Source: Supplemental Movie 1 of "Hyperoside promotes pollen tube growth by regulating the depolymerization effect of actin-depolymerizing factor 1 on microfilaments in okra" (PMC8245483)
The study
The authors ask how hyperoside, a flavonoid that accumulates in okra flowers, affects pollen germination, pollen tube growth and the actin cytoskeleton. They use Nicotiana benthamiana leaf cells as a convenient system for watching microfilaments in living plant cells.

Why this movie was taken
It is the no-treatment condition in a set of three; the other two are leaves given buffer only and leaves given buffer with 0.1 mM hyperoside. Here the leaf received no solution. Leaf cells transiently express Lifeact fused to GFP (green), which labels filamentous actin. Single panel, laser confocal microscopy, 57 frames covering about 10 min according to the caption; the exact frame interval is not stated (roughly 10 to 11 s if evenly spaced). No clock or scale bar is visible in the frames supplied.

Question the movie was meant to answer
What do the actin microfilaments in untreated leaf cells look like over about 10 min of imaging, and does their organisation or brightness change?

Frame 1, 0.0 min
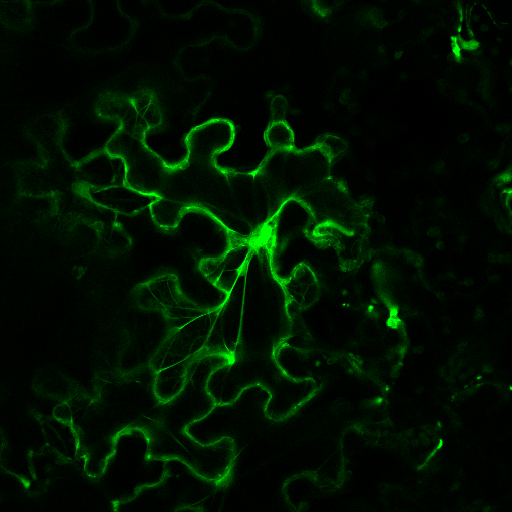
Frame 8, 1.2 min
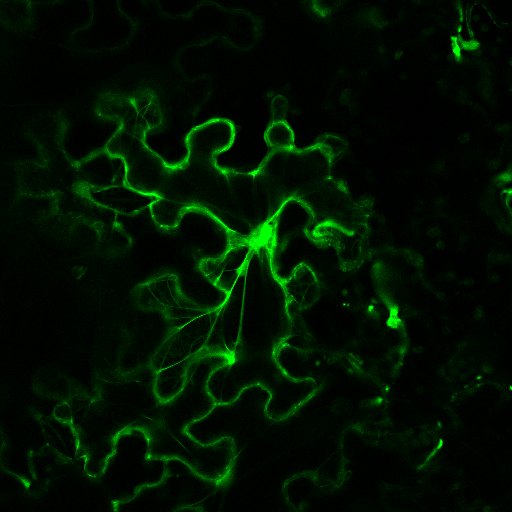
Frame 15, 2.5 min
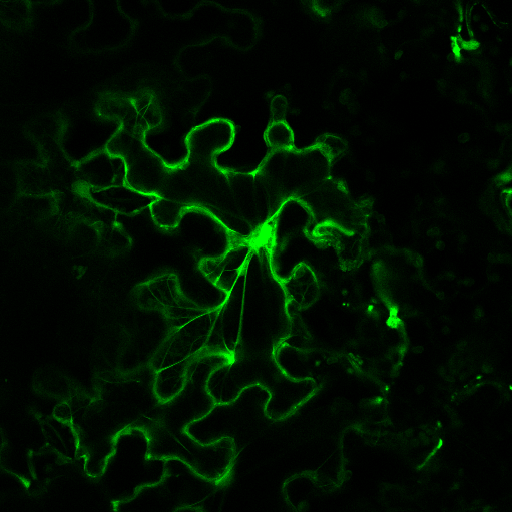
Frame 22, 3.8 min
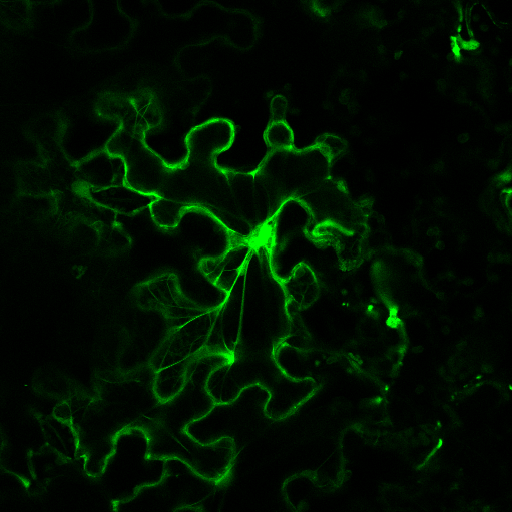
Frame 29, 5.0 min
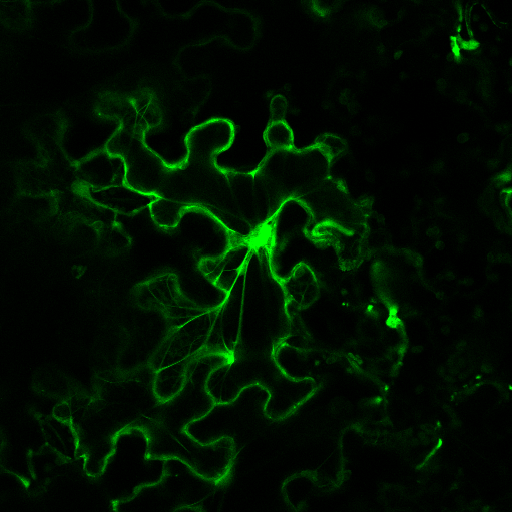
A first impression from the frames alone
The fine cortical actin mesh stays fixed for ten minutes, as still as the thick cables. The frames show thin filaments and their crossings in the small lobe in the same places from first to last frame. In living plant epidermis, thin cortical filaments normally grow, sever and rebundle within seconds to minutes, so stability of thick cables is expected but an equally static mesh is not. My inference is that the cell is either over-stabilised by Lifeact or physiologically quiet (mounting stress, low oxygen or low energy), or that the apparent filaments are small crosslinked bundles. This matters for the study because a baseline cell with little turnover could hide a stabilising effect of hyperoside.

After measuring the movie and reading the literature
Actin in one untreated leaf cell barely moves
In the one untreated leaf cell filmed, the visible actin strands, thin as well as thick, kept the same layout for ten minutes although single plant actin filaments normally last seconds, so this control shows unusually still or bundled actin, for a reason the movie cannot tell.

The cause of the stillness is untested: there is no expression series, second probe, viability marker or inhibitor, and only one untreated cell.

Thin cortical actin filaments in healthy plant epidermis usually grow, sever and vanish fast; single filaments live 15-20 s in Arabidopsis hypocotyl. In this untreated N. benthamiana cell the visible lobe strands do not follow that. In 4 of 4 lobes, with bright edges removed, the pattern still correlates at 0.946-0.966 after almost ten minutes, and 95-100% of the brightest mesh pixels are in place within one pixel. Cables score 0.967-0.979, so mesh and cables are about equally still. The measure can fail: filaments with a mean life of 28 frames (5 min) would bring it near zero, and sliding at 0.02 px per frame to 0.80-0.86. Frames are not copies and their noise is independent.

The observation is therefore real for visible strands in this cell. It does not cover fainter or shorter-lived filaments: at about 10.7 s sampling, only a transient filament about as bright as the visible strands would be detected. Measurements against perfect fixity are a slow fall in strand amplitude (0.82-0.98), a cable losing 47% of contrast, and a slow common change, probably bleaching and slight focus shift. The buffer field is less still, 0.872 and 0.899.

I read the mesh as small, over-stable bundles, more likely than not favoured by Lifeact, which slows plant actin at high level. A quiescent leaf piece is the main rival. The nearest opened paper is PMC5368923; only one more instance, longer and in another species, is left as new.

The paper reports no depolymerisation in ten minutes and plots flat intensity (Fig. 1), but not the lack of turnover. The first reader feared a still baseline could hide stabilisation by hyperoside. The paper claims depolymerisation, which it would not hide; but the hyperoside movie (1 of 1) has its own problem. Cortical mesh is smoothly replaced by cell outline, 35% of bright pixels gain and 38% lose in paired contours, and one component holds 91% of variance, as expected from a moving focal plane. Against a pure focus reading, 4 of 4 strands I measured there faded and none gained; focus change and true loss may coexist, and without a z-stack neither can be excluded.

Verdict: ordinary in kind, useful as a warning about the baseline and focus control.

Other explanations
1. Quiescent, stressed, low-energy or dying cell (about 25%; can combine with the best reading). For: almost no frame-to-frame change above noise in the bright area (99th percentile ratio 1.23; the noise model is fitted to the same movie, so a uniform change would be absorbed). Against: strands and outline look intact; organelles are unlabelled, so streaming was not tested; a spot moves, but in another cell and perhaps passively.
2. Sampling only: healthy filaments turn over unseen between about 10.7 s frames and only bundles are visible (about 15%). For: lifetime is about two frames, and faint filaments are below the detection limit. Against: visible bundles normally remodel, and these scarcely do.
3. Frames taken faster than stated (about 5%). No clock in the movie; Fig. 1 times fit 10.7 s but are the authors' labels.
4. Repeated frames or compression: rejected. Lobe edges inflating the score: tested and rejected.
5. Slow fading: bleaching plus slight focus change is likely; slow actin loss not excluded.

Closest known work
Nearest: PMC5368923 (opened in passages). Lifeact fusions in Arabidopsis cotyledon pavement cells by image-to-image correlation and kymograms; stable bundles with Lifeact-YFP, slowest in an over-expressor. Same: low actin dynamics linked to Lifeact in pavement cells. Differs: Arabidopsis, stable lines, 105 s. Left as new: only one further instance, over ten minutes, in one transiently expressing N. benthamiana cell.
PMC5540898 (opened): dose effects of Lifeact in tobacco pollen tubes; cites van der Honing 2011 (not opened) for reduced actin dynamics at high Lifeact.
PMC5847576 (opened): thin and thick GFP-actin structures dynamic in N. benthamiana leaf epidermis; different probe.
PMC13280191 (opened): single-filament lifetime 15-20 s, severing 0.008-0.014 /um/s, Arabidopsis hypocotyl.
PMC3426786 (opened): bundles more stable than fine filaments but still remodelling.
PMC5853952 (opened): plasmolysis lowers streaming and ER remodelling with little change in actin network.

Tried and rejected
Duplicate frames: none. Edge contamination: present in my first masks, removed, result held in 4 of 4 lobes. Low-power measure: rejected by turnover and sliding simulations. Earlier claim that a filament of half strand height would be seen: withdrawn, because strand heights had included lobe edge; the limit is about visible-strand height for 3 frames. Earlier statement that buffer is nearly as still: narrowed after edge removal (0.872, 0.899). Hyperoside movie as a positive control for turnover: rejected, plane change confounds it. Searches on low oxygen and streaming: no direct match.

